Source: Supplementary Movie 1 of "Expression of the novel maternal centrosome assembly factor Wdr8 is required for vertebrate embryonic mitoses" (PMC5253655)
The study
The authors knock out Wdr8, a WD40 repeat protein, in medaka (Oryzias latipes) with CRISPR–Cas9, inject mRNAs for normal or altered Wdr8 into one-cell zygotes, and follow the early cleavage divisions.

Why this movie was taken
The zygote comes from a Wdr8-/- mother and father, so it has no Wdr8 of its own. Within about 10–15 min of fertilisation it was injected with mRNA for human WDR8 fused to the yellow fluorescent protein EYFP. Green shows EYFP-huWdr8; the grey image is probably transmitted light (not stated). Single panel, live embryo in its chorion, confocal microscope with 20x water objective, maximum projection of z-planes 2–3 µm apart. It covers the one- to four-cell stages. The methods give one image every 37–49 s for the movies, but the interval between the frames of this file is uncertain. No clock or scale bar is visible in the first and last frames.

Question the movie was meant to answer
Where is EYFP-huWdr8 in the living blastomeres, and does its distribution change as they go through their division cycles?

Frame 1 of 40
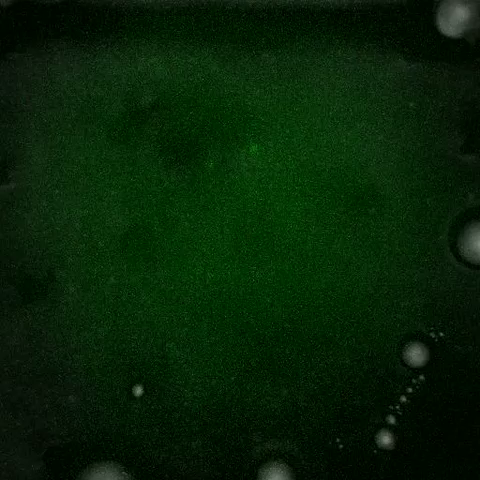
The system is a medaka zygote: a disc of cytoplasm, the blastodisc, sitting on a yolk with oil droplets. After fertilisation it cleaves in fast, nearly synchronous cycles of DNA replication and mitosis. The embryo's genome is still largely silent, so division runs on proteins and mRNAs stored in the egg. In fish generally, the sperm brings the centrioles, and the egg supplies most of the pericentriolar material that turns them into working centrosomes (PMC9481976). These then nucleate the asters and spindles that separate chromosomes and help place the furrows in such large cells. In other work, Wdr8 forms a complex with the centrosomal protein SSX2IP, and medaka without it assemble centrosomes poorly (PMC8997944). Because this zygote lacks its own Wdr8, the movie tests where the human protein goes and whether that changes with the cycle.

The zygote appears still undivided, with no furrow across the disc. It has probably begun translating the injected mRNA, since weak EYFP-huWdr8 signal is spread through the cytoplasm, although autofluorescence may contribute. Most of the protein seems soluble, but one concentration near the middle of the disc stands clearly above the noise and a fainter one beside it stands modestly above it. They could be an early centrosome pair, though one frame cannot show that they persist. The round bodies around the disc are probably oil droplets.

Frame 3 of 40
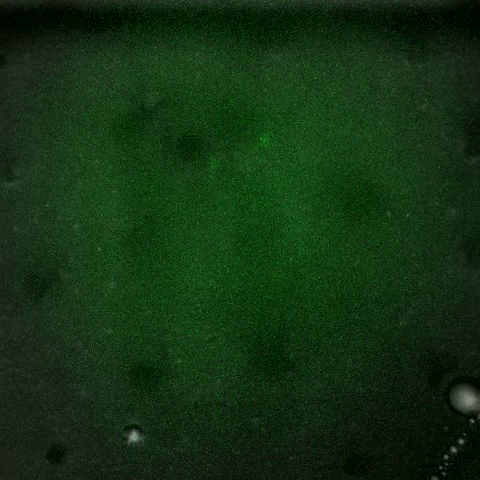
The zygote is still one cell, but its two EYFP-huWdr8 concentrations now look real. Both persist, become clearer against the cytoplasmic pool, and move steadily apart by roughly a quarter of their initial spacing, mainly because the brighter one shifts outward. This supports the earlier suggestion of a centrosome pair, with Wdr8 gathering in the material around the centrioles. Motors acting on microtubules probably drive the separation, but without a DNA or microtubule marker I cannot tell centrosomes parting before mitosis from centrosomes already moving apart within it; in medaka their spacing grows without a pause once the nuclear envelope breaks down (PMC10834446). No furrow has appeared.

Meanwhile the oil droplets travel outward on several sides, some leaving the field, while the foci do not follow them, so this is not simple embryo drift. In medaka, oil droplets are displaced from the animal toward the vegetal pole before the first mitosis (PMC10834446) as cytoplasm collects in the blastodisc, and that is probably what continues here. The cytoplasmic signal looks slightly brighter, but gathering cytoplasm could cause that as well as new translation.

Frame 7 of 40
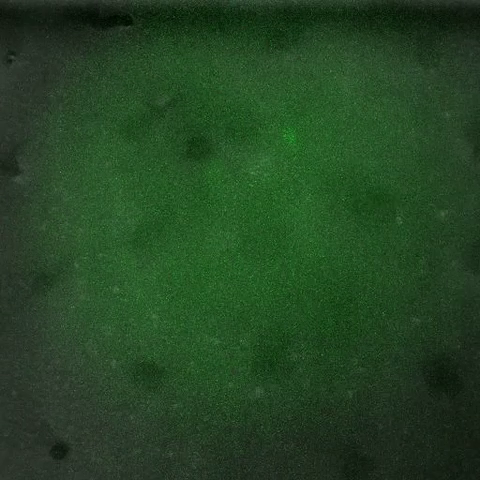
The zygote is driving its two EYFP-huWdr8 foci apart faster than before: their spacing grows by roughly half, with the largest step apparently at the end, though the fainter focus is now too diffuse to place exactly. The brighter focus broadens into a grainy patch rather than staying compact. Separation with spreading fits centrosomes whose pericentriolar material is enlarging and loosening, as centrosomes do in late mitosis of other early embryos. I lean toward anaphase or telophase, but centrosomes parting before mitosis remain possible without a DNA marker. Both foci keep Wdr8 while a large soluble pool remains, so recruitment is local.

Nearby shadows drift the way the brighter focus travels; allowing for that, both foci move apart, the brighter one somewhat more.

The blastodisc outline becomes rounder and clearer, and the last bright droplets leave the field, consistent with cytoplasm still collecting. EYFP signal rises inside the disc while it falls in the surroundings, so the rise is not just a brighter background. Cytoplasm streaming into the disc or new translation could each produce it. No furrow is visible yet.

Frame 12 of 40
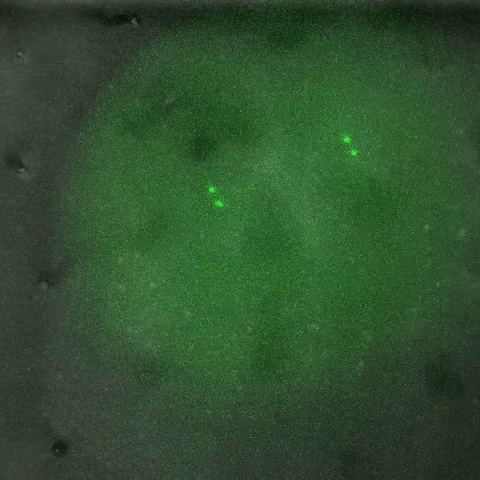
The zygote is passing from its first mitosis into the next cycle: each of its two EYFP-huWdr8 patches resolves into a compact pair of foci, giving four in all. This makes late mitosis much the better reading of the earlier separation and argues against two centrosomes parting before mitosis. Most likely, the centrioles of each mitotic centrosome disengage and each gathers its own pericentriolar material, so Wdr8 changes from a loose, grainy patch into bright points. The total signal on each side also rises, so Wdr8 is still being recruited or the centrosomes are moving into focus.

The two sides split almost together, which suggests a shared cytoplasmic cell-cycle signal. The distance between the pairs grows by roughly 70%, fast at first and then slowing, probably as growing asters carry them apart. Each pair lies nearly at right angles to the line joining the two sides. Medaka centrosomes usually take this position after chromosome segregation, and centrosome position sets the next spindle axis in fish and frog embryos (PMC10834446), so a perpendicular second division is expected.

The blastodisc margin draws inward and sharpens. A faint band has begun to appear midway between the pairs in the last two frames, probably the start of the first cleavage furrow, although the margin is not yet notched. Two tidy foci per side suggest orderly inheritance.

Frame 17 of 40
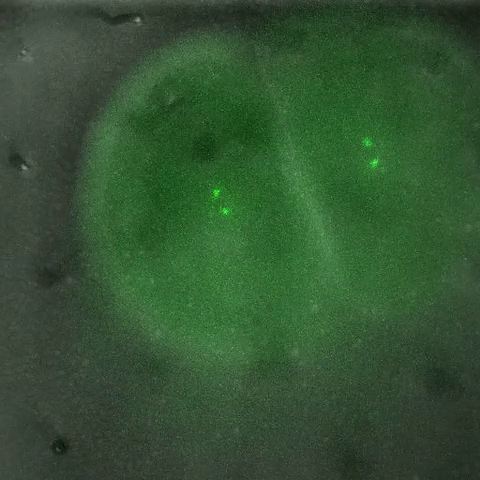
The zygote is dividing into two blastomeres while its centrosomes already prepare the next mitosis. A faint band midway between the EYFP-huWdr8 pairs sharpens and lengthens toward the margin, as a cleavage furrow would, while the margin rounds on either side. The furrow lies almost at right angles to the line joining the pairs. This fits asters meeting at mid-cell and activating RhoA and actomyosin there, as in other large embryos. The band is mostly transmitted-light contrast, so it does not show Wdr8 at the furrow.

Each blastomere inherits two foci. Within each pair they separate steadily, by about 45–55%, whereas the pairs move apart by only about 10%. Both pairs stay nearly parallel to the furrow, strengthening the prediction of a perpendicular second division. Motors on microtubules probably push the sister centrosomes apart during the brief interphase. Wdr8 remains compact at all four, so it appears to stay centrosomal between mitoses, although the exact cycle stage is inferred.

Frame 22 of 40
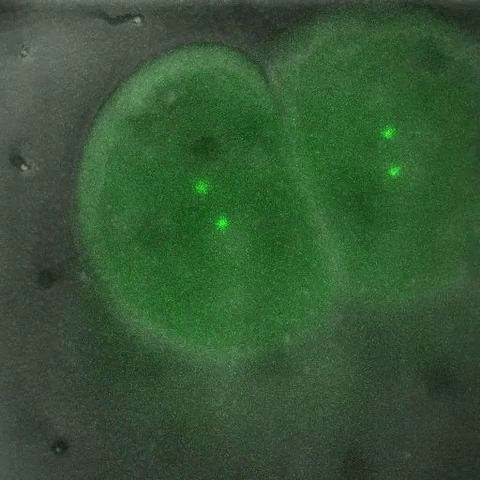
Both blastomeres are probably entering their second mitosis. Their sister centrosomes, marked by EYFP-huWdr8, part only slowly at first, then separate quickly over the last two frames, so the spacing within each pair nearly doubles. The two blastomeres do this together, as expected if they still share cell-cycle timing. In other animal cells, Cdk1 and Polo-like kinase switch on microtubule motors and enlarge the pericentriolar material at this stage. In medaka, each daughter nucleus also moves in between its two centrosomes before mitosis (PMC10834446), which could help part them. All four foci end larger, with about twice their starting signal, probably added from the soluble pool. In one blastomere both foci first dim, one almost to nothing, so movement in depth contributes there.

Each pair stays within roughly 10° of parallel to the first furrow, consistent with spindles that would cut perpendicular to it. Spindles themselves are not labelled. The two pairs also move a further 20% or so apart, toward the middles of their new cells.

Meanwhile the first furrow deepens: a wedge opens where it meets the margin and both blastomeres bulge beside it, probably through actomyosin contraction and cortical tension. Cytokinesis thus overlaps with preparation for the next division.

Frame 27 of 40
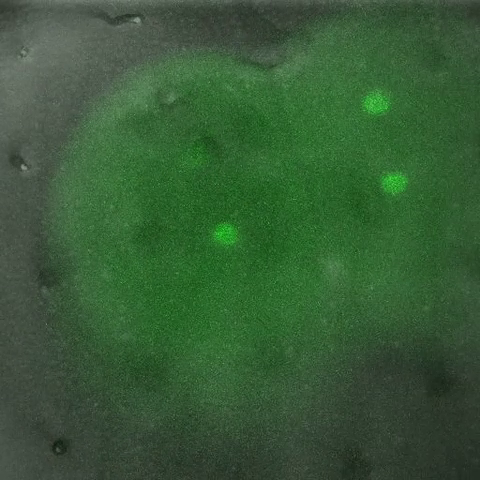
The two blastomeres are probably driving their second mitosis from spindle assembly into anaphase. The EYFP-huWdr8 foci in each move apart together, and their spacing doubles in both cells, with the largest step at the end. Medaka centrosomes separate continuously after nuclear envelope breakdown and leave the spindle poles in anaphase, while the spindle itself hardly lengthens (PMC10834446). Both axes stay nearly parallel to the first furrow, as expected for a perpendicular second cleavage, though no new furrow shows yet. At the start the two pairs also step about 6% back toward each other, perhaps as the old interphase asters let go.

Three foci swell about twofold in width into rounded, grainy patches, repeating the compact-to-broad change of the first mitosis. Their total signal roughly doubles within the first two frames, probably as expanding pericentriolar material takes Wdr8 from the soluble pool; it then changes little while the patches widen and their centres dim, so later swelling is mostly loosening. The fourth focus broadens but fades beside a shadow, more likely through movement in depth or shading than loss of Wdr8, since its partner remains bright.

The blastomeres spread outward and their margins soften; the wedge becomes shallower and the boundary fades. Cortical tension probably relaxes during mitosis, although focus may contribute. Two separate centrosome pairs alone cannot exclude partial furrow regression.

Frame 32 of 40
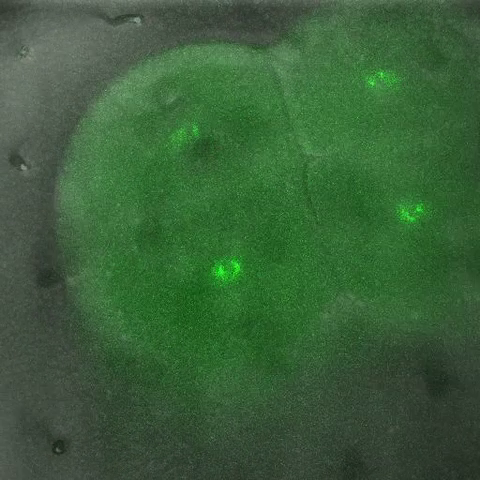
Both blastomeres are probably leaving their second mitosis, passing from anaphase into telophase. Their EYFP-huWdr8 centrosomes separate by another 70–75% in near synchrony, with the steps shrinking after a fast start. Because the medaka spindle hardly elongates in anaphase while its centrosomes pull away from the spindle poles (PMC10834446), growing asters are probably carrying them outward.

Each centrosome first widens across the spindle axis, then breaks into bright clumps and arcs around dimmer gaps. In worm embryos, phosphatase activity at mitotic exit and microtubule pulling together break up the pericentriolar material (PMC5829501). Something similar probably happens here, with Wdr8 staying on the fragments; in two of the three clear centrosomes total signal begins to fall at the end. By then all four contain two brighter points, about as far apart as the new pairs after the first mitosis but still embedded in the loose material, so the centrioles are probably already disengaged. The fainter fourth focus recovers and fragments too, confirming that it had not lost Wdr8.

The first cleavage boundary returns as a sharp line that lengthens inward, and the margins round up. This argues against the furrow regression I left open and fits renewed cortical tension at mitotic exit. A faint band, perpendicular to that boundary, begins to show between the separated centrosomes in the last two frames, probably the start of the second furrow.

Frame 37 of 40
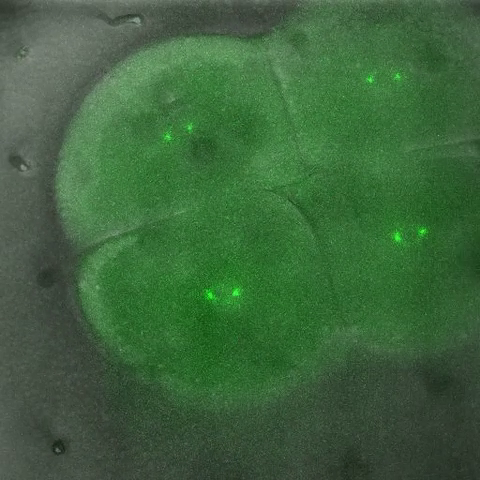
The embryo is completing its second division and reaching the four-cell stage, while its centrosomes reset for a third. At all four, the loose EYFP-huWdr8 cloud fades and two compact foci remain, making eight. The bright points seen earlier within the cloud are these same foci. Total Wdr8 falls by a third to a half at two centrosomes and less at the others, so it probably leaves with the outer pericentriolar material as this disperses, and stays around the disengaged centrioles; one centrosome keeps a faint halo. Over the interval the sister foci part by about 70% or more, while opposite centrosomes separate by only 15–20%.

The predicted perpendicular furrow becomes clear between the separated centrosomes in both blastomeres. It is clearest first near the first cleavage plane, then extends to the margin, which notches as the daughters round up. Their bulging also curves part of the first boundary. Each new pair lies roughly parallel to the second furrow, so the next spindles would turn 90° again.

Wdr8 has thus repeated its compact–broad–paired cycle in synchrony. In the study's companion movie a Wdr8-/- embryo given EGFP alone divides irregularly, its first cleavage making three lobes. The orderly division here therefore fits rescue by human WDR8, though this compares single embryos.

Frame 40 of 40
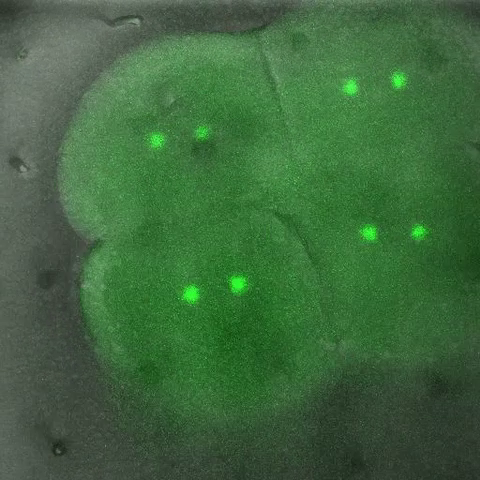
All four blastomeres are probably entering their third mitosis. In every cell the sister centrosomes nearly double their spacing (about 75–90%), in a fast, slow, fast sequence the cells share. As before the second mitosis, all eight EYFP-huWdr8 foci swell and brighten together, mostly in the first two steps. Simultaneous growth in every cell makes focus an unlikely cause, so Wdr8 is probably being recruited with expanding pericentriolar material.

The pairs lie within roughly 15° of parallel to the second furrow, prefiguring another right-angle division that the movie does not reach. Opposite pairs separate slightly at first, then step about 7% closer together in both halves of the embryo, as they did on entering the second mitosis. Aster-driven transport has probably ended, perhaps with the interphase asters letting go.

The second boundary fades inward of its marginal notch while the first persists. Mitotic cortical relaxation or focus could explain this; completed cytokinesis is not proven.

Wdr8 is therefore centrosomal throughout, its amount and spread changing with the cycle above a persistent soluble pool. EGFP alone shows no such foci in the companion wild-type and Wdr8-/- movies, so Wdr8 rather than the fluorescent tag directs this. The regular cleavage, unlike that of the EGFP-injected mutant, fits functional rescue in this one embryo.

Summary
The medaka zygote divides using maternal supplies: centrosomes gather pericentriolar material, organise the microtubules that separate chromosomes, then split for the next round. Times are given in frames because the interval is uncertain. Matching centrosome spacings recur 20 frames apart from the first to the second mitosis (7 and 27) and 17 from the second to the third (22 and 39). Medaka cycles last about 36 and then 30 min at 24–25 °C (PMC10834446), so a frame is probably near 1.8 min if this embryo keeps that pace.

In the single cell, two weak EYFP-huWdr8 foci separate (frames 1–7) and one becomes a grainy patch, probably in late mitosis. By frame 12 each is a compact pair and a faint first furrow has begun. It is clear by frame 17 and deepens by frame 22, while both blastomeres' sister centrosomes separate and brighten for mitosis two. Foci broaden by frame 27 and fragment at widely separated centrosomes by frame 32, each already holding two bright points as the perpendicular second furrow starts. By frame 37 there are eight compact foci in four cells. By frame 40 all eight have enlarged and sister centrosomes have moved apart, probably entering mitosis three. Margins soften around the second mitosis and round up afterward. Spindle stages are inferred, since DNA and microtubules are unlabelled.

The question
The movie answers this clearly for overall location, and partly for cell-cycle timing. EYFP-huWdr8 sits at paired foci that separate, duplicate and are inherited as centrosomes should be, above a diffuse cytoplasmic signal that may include autofluorescence. EGFP alone forms no such foci in the companion wild-type and Wdr8-/- movies, so the tag is not responsible. The protein stays at the foci throughout, but its distribution changes: compact and brightening before mitosis (frames 22 and 40), broad around probable anaphase (27), fragmented around probable telophase (32), and paired and compact afterward (12 and 37). Total signal doubles on entry to mitosis two (22–24) and falls at most centrosomes afterward (30–35). The early foci (1–7) are weak. Without centriole, pericentriolar, DNA or microtubule markers, the exact compartment and stages remain inferred. The EGFP-injected mutant makes a three-lobed first cleavage whose boundaries partly fade, whereas this embryo divides evenly into two and four. Rescue is therefore well supported, but from one embryo of each kind.

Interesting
1. Wdr8 patches widen across the spindle axis and break into arcs around dim gaps (frames 28–32); the new pairs then lie along that direction (37). Medaka centrosomes normally separate across the spindle axis (PMC10834446). Pulling on the outer pericentriolar material may help set it. The shape is clear; the cause is a guess. Test by imaging centriole and microtubule markers together, then cutting asters with a laser.

2. Centrosomes carry roughly a quarter as much signal, or less, in the first mitosis (frame 7) as the three clear ones in the second (about frame 27), although the cytoplasmic signal rises only about a quarter. From the second to the third, signal per focus is up to 60% higher at matched spacing (22 and 39), but only about 15% higher one frame later, despite twice as many centrosomes. Wdr8 may not be limiting, perhaps because translation continues. Confidence is moderate to low, since depth differs, phase matching is coarse and the brightest late foci saturate. Test with calibrated volumes, different mRNA doses and injected protein.

3. Blastomere margins soften and the first boundary fades around mitosis (frame 27), then both sharpen (32); the second boundary partly fades by 40. The first boundary also fades and returns in the EGFP-injected wild-type embryo, so this is probably normal. Cortical tension may follow the cycle. Confidence is low to moderate because focus contributes. Test with membrane and myosin reporters, tension measurements and Cdk1 inhibition.

